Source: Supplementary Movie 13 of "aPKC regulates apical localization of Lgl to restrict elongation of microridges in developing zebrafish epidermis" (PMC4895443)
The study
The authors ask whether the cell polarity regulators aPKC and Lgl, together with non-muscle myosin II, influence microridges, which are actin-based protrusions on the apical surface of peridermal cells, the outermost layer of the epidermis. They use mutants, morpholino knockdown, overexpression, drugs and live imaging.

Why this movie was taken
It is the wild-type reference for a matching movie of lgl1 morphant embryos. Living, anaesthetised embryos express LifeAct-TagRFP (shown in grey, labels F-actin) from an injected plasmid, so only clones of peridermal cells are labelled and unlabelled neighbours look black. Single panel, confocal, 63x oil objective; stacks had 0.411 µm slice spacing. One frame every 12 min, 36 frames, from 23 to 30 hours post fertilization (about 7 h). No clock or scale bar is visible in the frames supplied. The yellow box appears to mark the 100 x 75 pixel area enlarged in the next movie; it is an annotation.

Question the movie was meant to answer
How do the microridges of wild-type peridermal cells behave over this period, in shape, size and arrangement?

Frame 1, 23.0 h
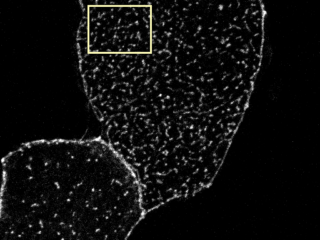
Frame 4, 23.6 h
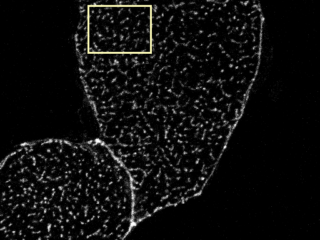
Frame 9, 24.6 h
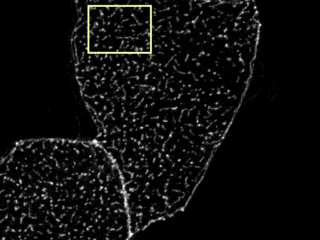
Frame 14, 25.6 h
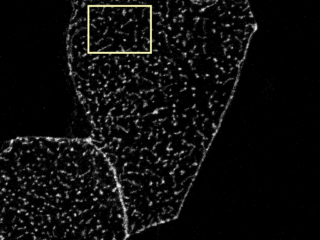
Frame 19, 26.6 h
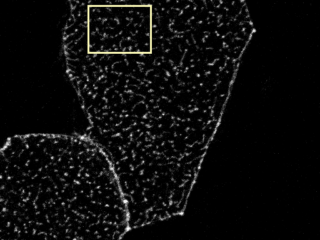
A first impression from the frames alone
The enlarged wild-type reference region lies on a cell that goes through mitosis, with the furrow outside the box. Seen: the box stays over the larger cell, which loses protrusions at 27.2-27.8 h, regains them, and divides at 28.2 h with the furrow outside the box. Inference: if the box is the area enlarged in the companion movie, that view could show loss and later elongation with no sign of division. The cell-cycle change could then be read as ordinary developmental turnover or maturation, which would affect any comparison with lgl1 morphants.

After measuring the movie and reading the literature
Wild-type reference patch comes from a dividing cell
The small patch of skin cell used to show how normal surface ridges change with age sits on a cell that loses most of its ridges, divides just outside the patch and rebuilds them, and the published picture series skips the loss, so division and ageing cannot be told apart in that one example.

Microridges are actin ridges on the outermost cells of zebrafish skin. Movie 13 is the wild-type reference for a claim that ridges fail to fuse and stay short in lgl1 morphants between 23 and 30 hpf.

What cannot be tested comes first. There is one dividing boxed cell, no cell-cycle marker, and no set of cells aligned by division time. The cause of any late lengthening is therefore untested.

What is seen is clear. The box is the area enlarged in Movie 14: 8 of 8 tested frames match at one position (r 0.907-0.935). Total ridge length in it falls from about 127 um to 48 um at frame 25 and is 132 um in frame 27, when a furrow appears below the box. Recovery starts by frame 26. The neighbour keeps 64-66 objects through the loss, so focus and bleaching do not explain it. Movie 14 alone shows only thinning and recovery.

This biology is known: PMC4309568 reports that microridges collapse, vanish before the furrow and return during and after cytokinesis at 30 hpf.

What remains is how the example is used. By eye, all 8 wild-type panels of Fig. 4a match this region at frames 1, 5, 10, 15, 20, 27, 31 and 36. The loss falls between the 27 and 28 hpf panels and is not shown; frame 27 is one frame from nominal 28 h, so intent cannot be inferred. None of the 3 main morphant cells divides in the 16 frames viewed. The searched text and supplement do not mention division.

Several measurements limit the claim. Two of three show no net lengthening in the box (1.16 to 1.17 um; 3.36 to 3.32 um, p = 0.98); the third gives about 2.1 to 2.4 um, p = 0.037 on non-independent frames. In Movie 3, 2 of 3 regions lengthen without dividing in view. The neighbour here, mitosis-like at frame 1, stays short for 7 h. The morphant box may itself be recovering at its start. Quantified Lgl results use fixed tissue. So the confound concerns one illustrative live comparison, not the paper's statistics.

A firmer side finding: the last frame of Movie 1 (19-22 hpf) and the first of Movie 13 (23-30 hpf) are the same image (r 0.972). They are one recording, with stage labels about one hour apart.

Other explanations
1. Age-dependent maturation explains the longer ridges late in the movie. For: in Movie 3 (27-30 hpf) the boxed cell, not dividing in view, goes from 2.98 to 5.19 um, and a second region from 2.18 to 3.77; a third region does not (2.39 to 2.27), so 2 of 3. Their history before 27 hpf is unseen, and the second region borders a midbody-like focus. Against here: the neighbour of the dividing cell does not lengthen (1.86-1.92 to 1.62 um, p = 0.013 downward). Probability that age is the larger part: 0.45.

2. Completing mitosis alone causes elongation. Against: that neighbour has a mitosis-like loss at frame 1 (25 objects, then 61 one frame later) and stays short for 7 h; its furrow was not seen. Also against: no robust net lengthening in the box. 0.12.

3. Focus, drift or bleaching explains the loss. Against: stable neighbour in the same frames, and full return. 0.01.

4. Box unrelated to the enlarged movie. Excluded by the pixel match.

5. The morphant box cell is also post-mitotic at the start: dim and sparse at first (12, 20, 14, 20, 27 objects in frames 1-5). Reporter onset or focus would look the same. 0.25. If true, it weakens the contrast 'dividing wild type, non-dividing morphant'.

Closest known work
PMC4309568 (passages read): at 30 hpf in zebrafish epithelial cells, microridges shorten to puncta, disappear just before the furrow, return as dots during furrowing and lengthen after cytokinesis; neighbours keep theirs. Same: the whole cell-biological sequence. Left as new: only that this paper's wild-type live reference is such a cell, that its figure series omits the loss, and that two movies share a frame under different stage labels.
PMC6704121 (searched inside): only a reference title mentions cytokinesis.
PMC10238495 (searched inside): no division terms.
PMC7535935 (abstract opening only): keratins and ridge length; not opened.

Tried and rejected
First template match used scales of 0.7 and above and failed (r < 0.3); the right scale is about 0.19x.
The zoom segmentation of a check scored the visibly punctate morphant as longer than wild type (5.56 against 3.36 um) because bright objects merge, so its lengths are not compared across movies.
The frame-scaled version passed a positive control (Movie 3 box, 2.98 to 5.19 um). It does not separate the morphant box (1.8-2.2 um) from the wild-type box (2.0-2.6 um outside mitosis) clearly, which limits any claim about the morphant contrast.
A wide window on the upper daughter rose from about 2.0 to 3.7 um (p = 1.8e-05), but the cell edge probably enters it, so it is not used. The lower-daughter window shows no significant change in mean (p = 0.23) and may include edges in early frames.
Fig. 4a frames were matched by eye; figure pixels were not available to scripts.

